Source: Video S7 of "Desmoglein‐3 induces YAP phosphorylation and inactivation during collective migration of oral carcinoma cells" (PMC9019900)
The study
The authors compare human oral keratinocyte and oral squamous carcinoma cell lines, and test how the cell-cell junction protein DSG3 and the transcription cofactor YAP relate to each other and to cell migration. They change protein levels by siRNA knockdown or by stable retroviral expression.

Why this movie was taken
It is the control half of a pair. H413 cells (human buccal mucosa carcinoma line) carry the empty vector ("Vect Ct"); the partner movie shows H413 cells overexpressing full-length DSG3 with a Myc tag. Cells were seeded sparsely overnight and treated with mitomycin C (3 µg/ml, 3 h) to block proliferation. The frames are greyscale, single panel, with no described fluorescent marker, clock or scale bar; the methods give a 10× objective. Images were taken every 20 min for a stated 15 h (51 frames in the file would be slightly longer); playback 8 frames per second. Cells were tracked manually for distance and velocity.

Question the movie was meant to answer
How do sparsely seeded control H413 cells move and behave over time, as a baseline for comparison with DSG3-overexpressing cells?

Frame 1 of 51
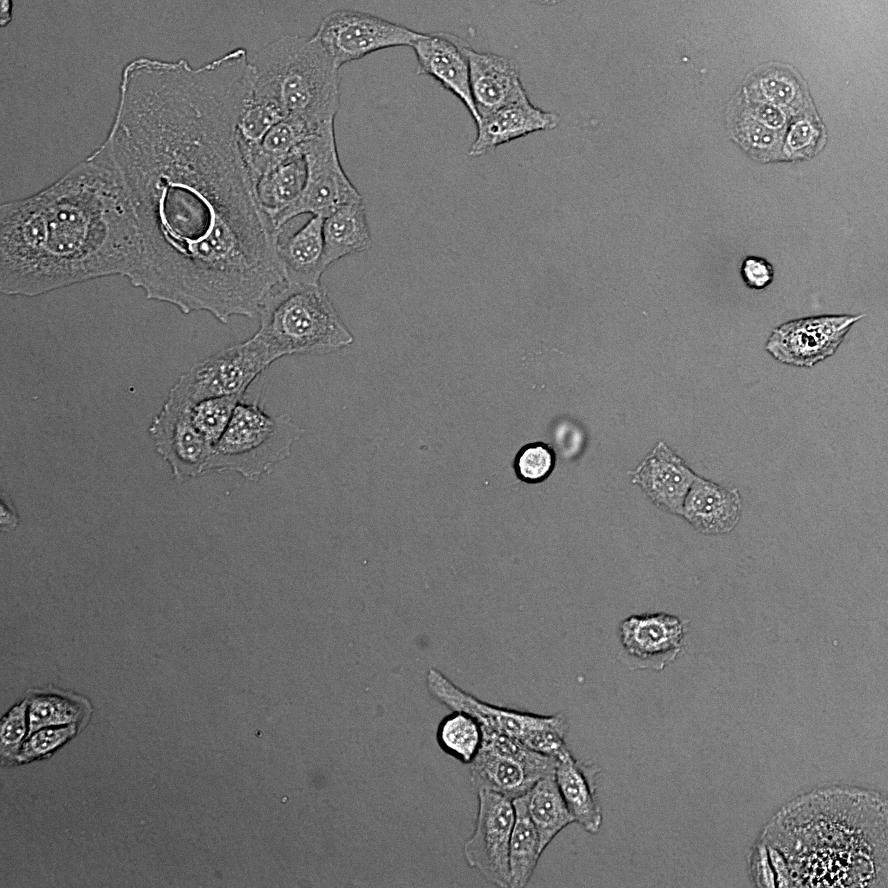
H413 cells are oral carcinoma cells that still behave as epithelium: adherens junctions and desmosomes, which contain DSG3, bind neighbours together, while actin-driven protrusions and substrate adhesions pull their free edges outward. Movement depends on how these forces balance. These cells carry empty vector, so they show behaviour at their own DSG3 level, and mitomycin C crosslinks DNA to limit division, so changes in island shape should mostly reflect migration. DSG3 and YAP are unlabelled; the contrast comes from cell thickness and refraction.

After overnight attachment, most cells have already joined into islands of two to a dozen or more, with flattened bodies, distinct nucleoli and close contacts, leaving much substrate bare. The large island strings cells into chains with smooth, concave free edges, which suggests contractile tension between anchored points. Thin, ruffled lamellae fan out from its lower end and from a lone cell, so protrusion is probably under way, though one frame cannot show direction. The population is uneven: very large, spread cells, one holding a refractile-rimmed vacuole or engulfed body, sit beside compact ones. A few rounded, bright cells could be poorly attached, dying or in mitosis if they passed S phase before the drug acted; later frames may distinguish these.

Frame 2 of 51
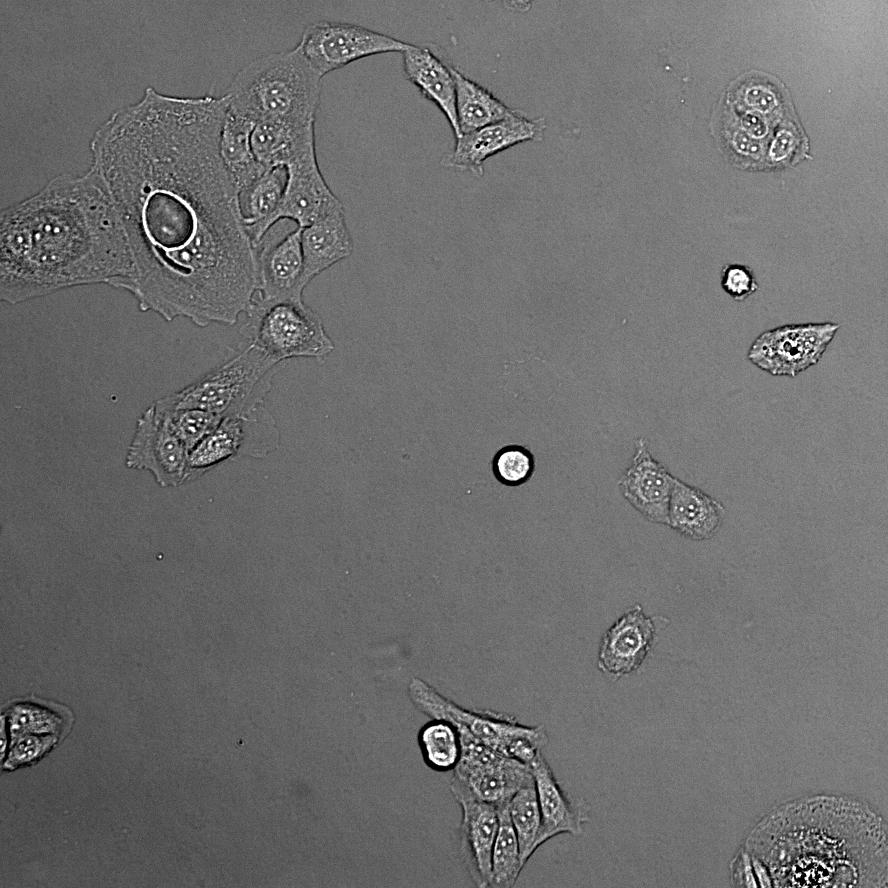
The H413 cells are remodelling their free edges within 20 minutes while their junctions hold, so protrusion is turning over faster than the islands rearrange. Nearly everything shifts together, which is stage drift rather than migration. Beyond that shift, the lone cell has lost most of the fan-like lamella on one side and its body has lengthened along a new axis, as if it were repolarising. One cell of the nearby pair has drawn out a narrow tip while keeping its shared border. The very large cell has pulled back its ruffled upper margin, probably as adhesions there released under actomyosin tension, and a small ruffle has formed along the smooth edge of the lower island.

The rounded cell on that island has become oval, with two bright bands at opposite ends. This suggests chromosomes separating in anaphase, so it may have escaped the mitomycin block; two daughter cells would confirm it. The isolated round cell remains unspread.

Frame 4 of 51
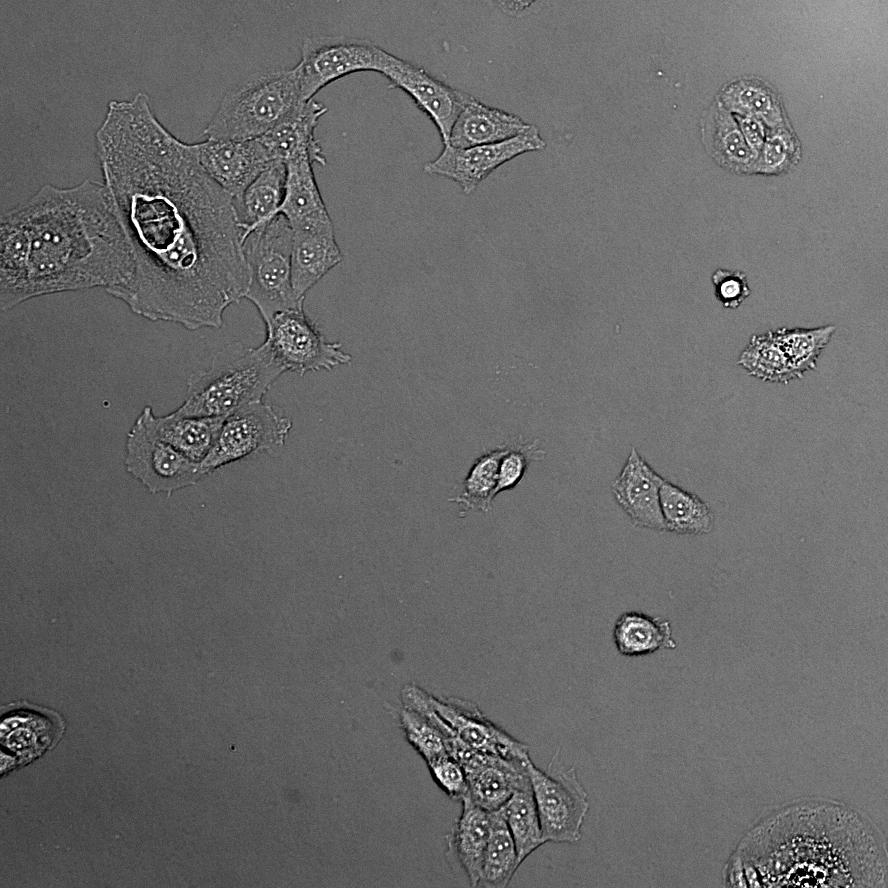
Two H413 cells have completed division despite mitomycin C, confirming the suspected anaphase and showing that the isolated round cell was mitotic rather than simply unspread. Each made two rounded daughters within 20 minutes and both pairs were flattening by 40, as mitotic cortical tension presumably relaxed and substrate adhesions re-formed. The isolated sisters stay in contact while extending fine protrusions outward; the other pair lines the island's margin, so the island gains cells without migration. Their parents had probably passed S phase before the drug acted, though incomplete inhibition is possible.

The lone cell has gone the other way, retracting steadily into a compact, refractile body with one small ruffle. That could be loss of adhesion or entry into mitosis. The very large cell keeps narrowing, leaving a deep concave edge against its neighbours, and its smooth vacuole has become crumpled, perhaps from fluid loss or contractile squeezing. Nearby, cells at the large island's edge now extend jagged protrusions, so once-smooth margins can become protrusive.

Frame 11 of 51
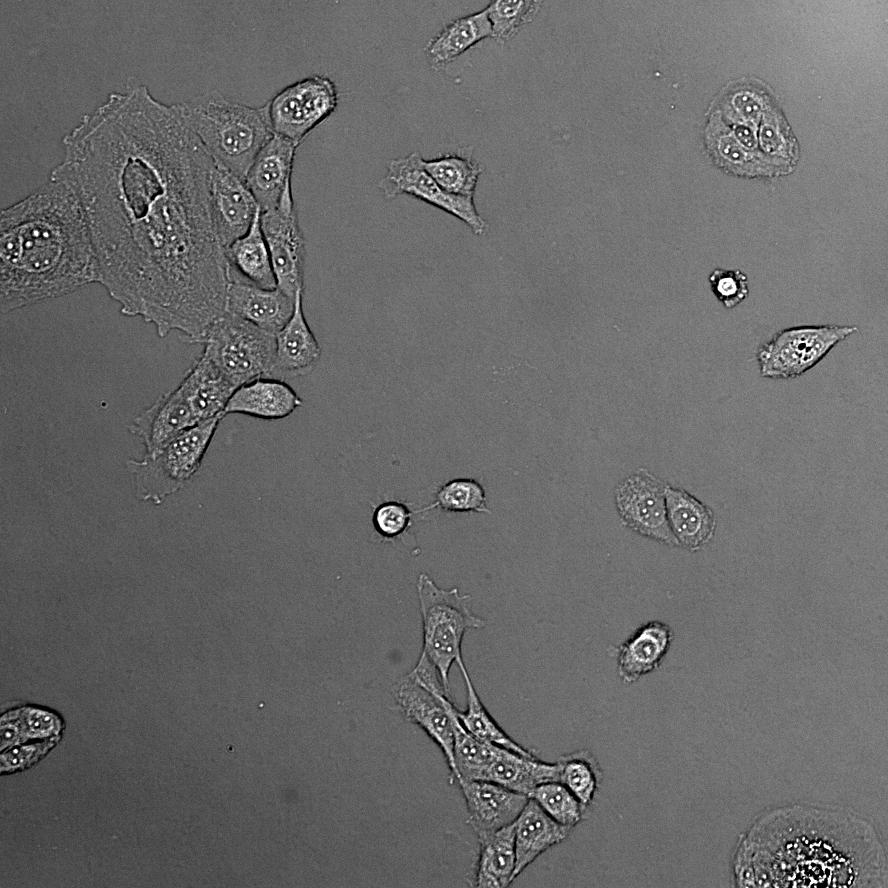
The control H413 cells' junctions now yield under load: over about 140 minutes the large island has lost its arched arm. The bridge thinned gradually while its two nuclei drew together, then parted from the end cells within one 20-minute interval. Its stump, still holding both nuclei, recoiled into one compact, refractile body, while the two end cells stayed joined and became a free pair. Such recoil suggests the bridge was under actomyosin tension; whether a junction or substrate adhesion failed first is unclear.

The isolated sisters also stretched apart and now share only a thin strand, with one rounding up again. In the lower island, a cell crawls outward from the tip behind a jagged lamella, opening gaps spanned by drawn-out tethers. Not all contacts loosen: the cluster of four barely changes. At the large island's lower end one cell has drawn into a refractile club, and an interior cell has narrowed; both may be starting to round up.

The very large cell has re-spread over its concave margin, so its narrowing was reversible. Its crumpled vacuole was smooth again within 20 minutes and stayed full-sized for another 40, then began to shrink, so the crumpling was not the start of a steady collapse. The lone cell remains compact and undivided, which weakens the mitosis reading.

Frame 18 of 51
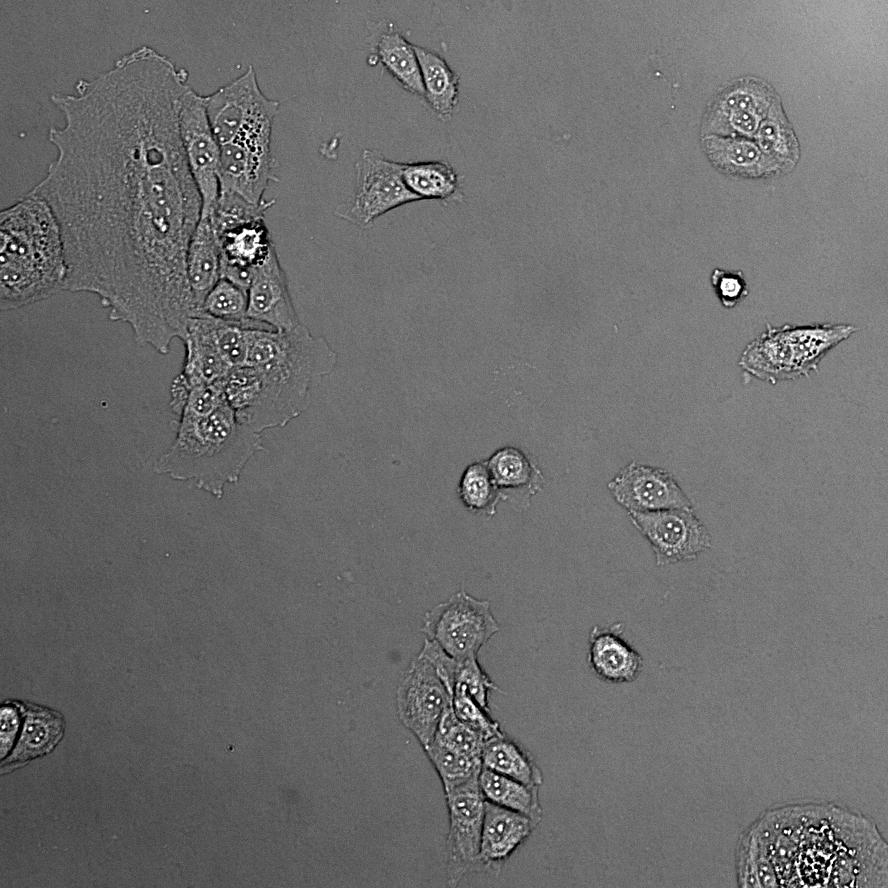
The control H413 islands are now consolidating: contacts that stretched earlier re-form while individual cells enter division with different outcomes. Below the large island, a compact cell rounded up completely, showed a plate-like midline, widened in apparent anaphase and cleaved. Within about 40 minutes its daughters were flattening and rejoining the island, whose lower cells now spread thin, broad lamellae over bare substrate. An interior cell also rounded and later showed two lobes with a cleft between them, as if cleaving, but 40 minutes on it is a single spiky, refractile body. Failed cytokinesis fits best; apoptosis is also possible, and mitomycin-damaged DNA could lead to either. Its neighbours stay packed around it.

The recoiled stump has re-spread as one body with two nuclei and a cluster of small vacuoles. No border shows between the nuclei, so it may be binucleate. The very large cell's vacuole has shrunk to small remnants.

The isolated sisters rejoined, separated visibly, then met again, so their contacts are reversible; one sent a long process toward the other before reunion. The lower island's outward excursion also reversed, its tethers shortening as the tip cell drew close. Free pairs shift and turn while keeping their shared borders, and one that entered the field is crossing bare substrate, so adhesion couples movement without stopping it.

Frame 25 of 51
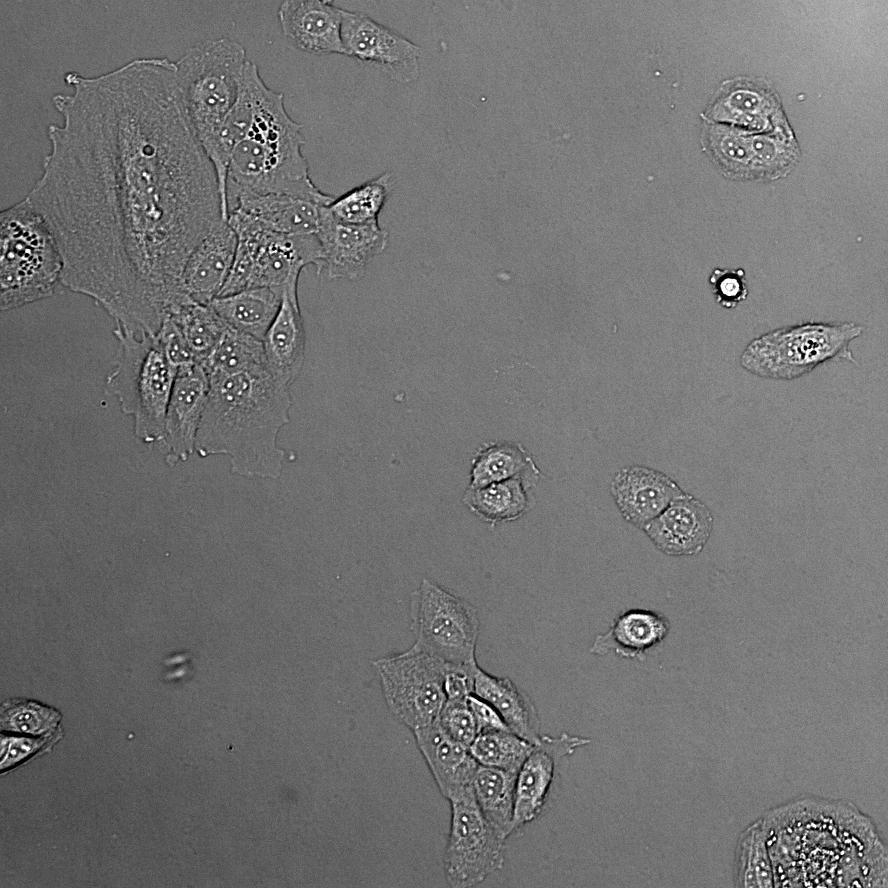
The control H413 cells' large island is now recapturing the very pair it shed when its arm broke. An island cell spread a broad lamella toward the pair over about 40 minutes, and the pair turned and closed the gap; fine processes then bridged it, and the pair now abuts the margin, about five hours after separation. Adherens junctions probably form first, since they precede desmosomes in other work [PMC9577410], though neither is visible here.

The spiky cell lost its refractility within 40 minutes, leaving a flat, granular, vacuolated region among its neighbours. This makes death less likely and re-spreading after a failed division more likely, though engulfment by a neighbour remains possible.

A cell beside the very large one has polarised: it spreads a broad lamella over the free edge, its nucleus has moved that way, and it trails a thin tail still fixed deeper in the island. The free pair that entered earlier has advanced about one more cell length toward this margin without separating. The lower island broadened from a chain into a more compact group while edge cells extended processes, and the sisters pivoted around each other without parting. Cells here therefore do travel, but mostly with their contacts intact.

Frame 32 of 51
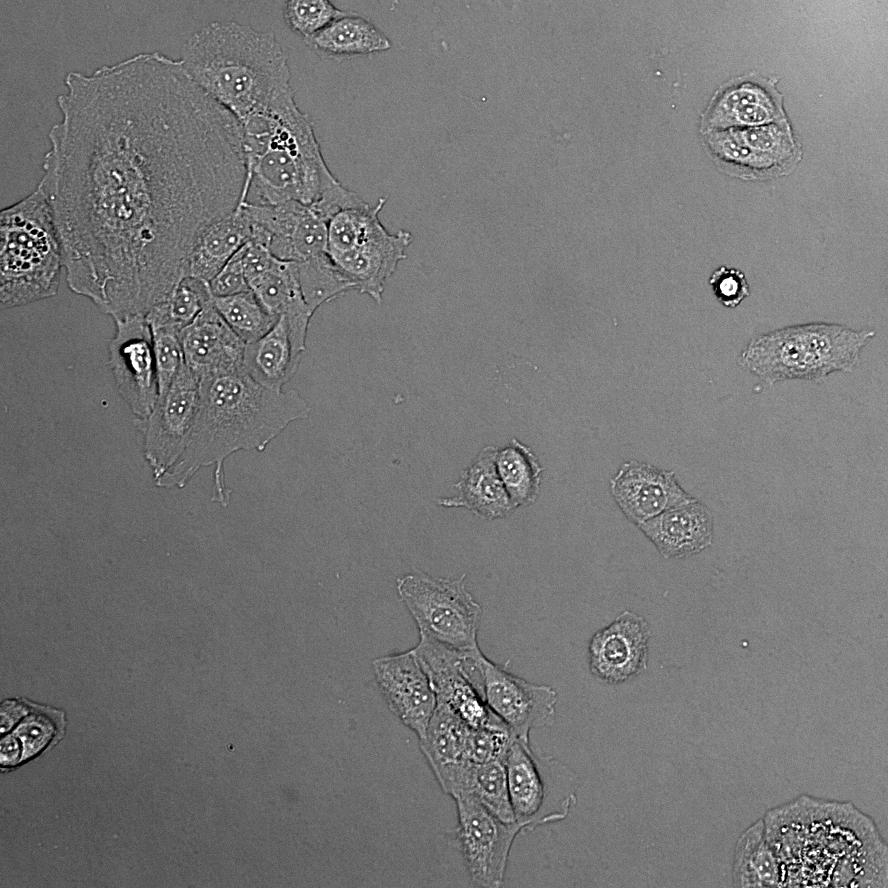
The control H413 cells spend much of their motility on reorganising contacts and testing free edges, while the islands slowly cover more substrate. The recaptured pair has become part of the large island: its bright, compact cell flattened over about 80 minutes, and the pair now sends spiky protrusions outward. The free edge is apparently becoming protrusive while contacts with the island hold.

Inside that island, the granular patch left by the once-spiky cell now resolves into two small nuclei side by side. The nucleus had therefore probably divided and the cell survived, whether as one binucleate cell or as two daughters.

The isolated sisters stretched into an offset line, then drew together as their shared border swung through a large angle. Protrusion at opposite ends probably turns the pair, since adhesion keeps the cells from separating. At the lower island's flank, lamellae form and withdraw within 20 to 40 minutes, while a cell near the lower tip has drawn out a long, curved process.

The isolated compact cell flattens and ruffles but hardly moves; migration probably also requires stable polarity. Inside the lower island, one cell has become bright and granular, suggesting crowding or early damage; a cell on the large island's side has also turned refractile, its fate still open.

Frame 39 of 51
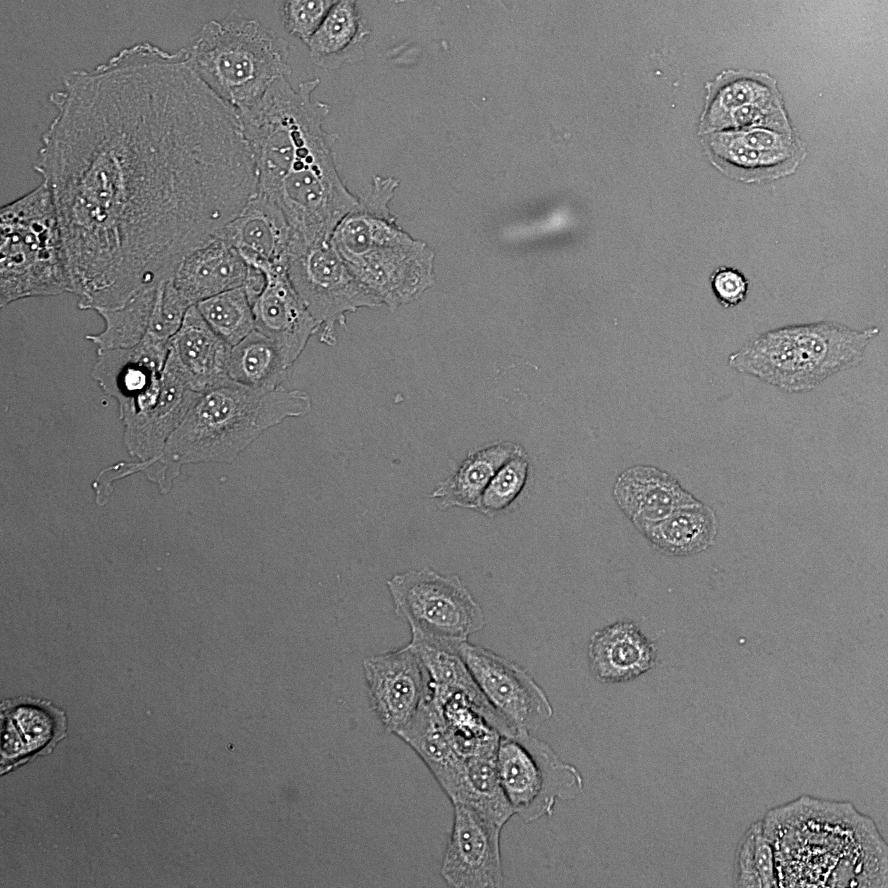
A control H413 cell at the large island's side is attempting a division that does not resolve normally. The refractile cell rounded fully within about an hour, leaving thin retraction tethers, then split into two joined bright bodies. Normal daughters earlier were flattening within 40 minutes, but here one body is still round and refractile and the other is small and granular. The sequence recalls the interior cell's, so failed cytokinesis after mitomycin damage is the leading guess, with apoptotic fragmentation the alternative. Adjacent cells now spread jagged lamellae around it.

The polarised cell beside the very large one has released its rear: the taut tail snapped near its lower end and recoiled into a short stub within 20 minutes, then merged into the cell body. It had stayed anchored for about five hours while the nucleus moved forward, so letting go at the back probably limited this cell's advance. The island surface behind it is now continuous.

Deeper in the island, a curved cleft opened beside a narrowed cell, so consolidation is not uniform. In the lower island, the long process withdrew and a broad lamella replaced it; the granular interior cell is now darker and vacuolated, which favours damage. The isolated sisters lie side by side, still joined.

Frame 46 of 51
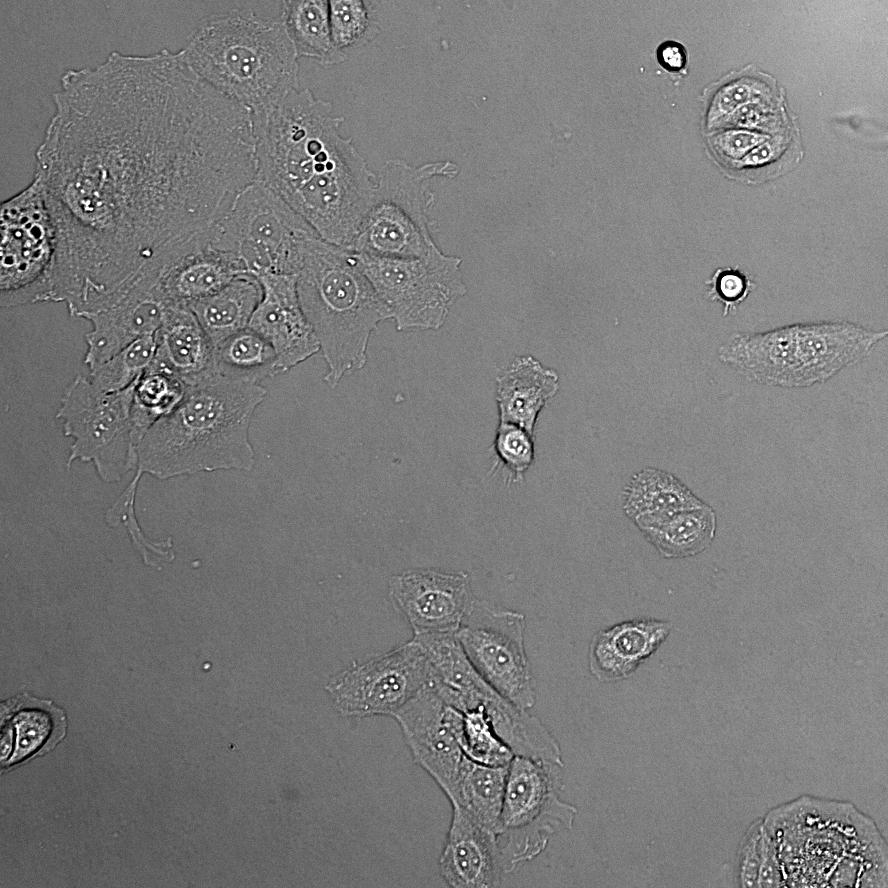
The control H413 cells are now polarising without breaking contact. The isolated sisters turned from side by side into single file over about 80 minutes; then one spread a broad lamella and moved off, stretching the pair into a narrow neck, while its partner trailed compactly with fine rear fibres. The pair now has a leader and a follower, although nothing here shows whether their contact sets that order. The long-compact lone cell has also elongated, so it can still polarise, though its net travel remains small.

The divided cell on the large island's side now appears as one body: the smaller, granular part was no longer distinct after 20 minutes. The remaining refractile part then lost its bright rim within about 40 minutes and has become a lobed, granular patch among its neighbours. Re-spreading after abnormal mitosis and engulfment both fit, and no clear daughter nucleus is visible yet. The damaged cell inside the lower island has instead condensed into an angular, refractile body, probably dying, while surrounding cells spread outward and still enclose it. The large island's recaptured pair keeps pushing its free edge outward, a lower process has lengthened again, and the whole island now covers much more substrate than it did after losing its arm.

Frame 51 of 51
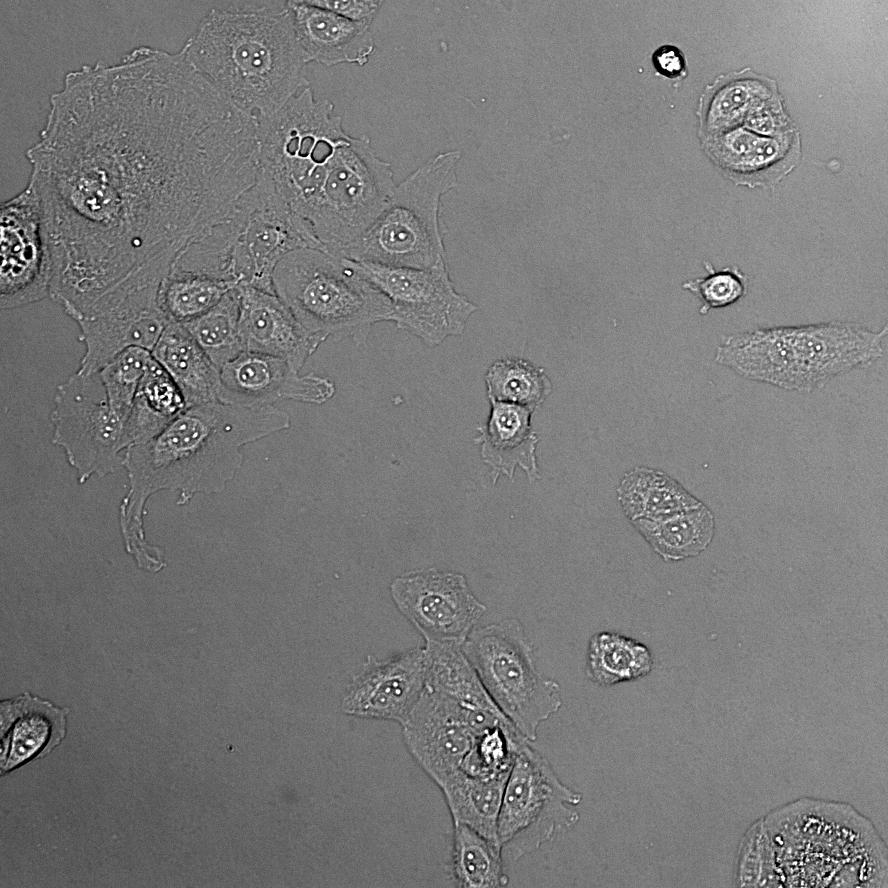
The control H413 cells end the movie more spread, with polarity that rarely lasts. The isolated sisters' leader-follower order was brief: within 40 minutes the spread leader retracted and the pair became compact, then the former trailing cell spread a jagged lamella the opposite way. Their junction survives, but it does not fix which cell leads. The lone cell also lost its elongation within 20 to 40 minutes, whereas the spiky round cell grew a few processes and began to flatten.

At the large island's edge, one cell withdrew a long protrusion within 20 minutes as a neighbour began extending a finger-like lobe, and the curved cleft inside nearly closed. The interior cell's two nuclei lie close together with no clear border, which fits a binucleate cell. Vacuoles in the other two-nucleus cell became fewer and larger, probably by fusion. The refractile remnant in the lower island shrank further as neighbours occupied its space, which favours death.

The baseline is therefore rapid protrusion and retraction, persistent but remodelling contacts, and gradual spreading: the lower island and the isolated spindle-shaped cell each cover about 1.8 times their starting area. Most cells end within a cell length of where they began; a few, such as the travelling pair now beside the large island, went further. DSG3's role cannot be judged from this control alone.

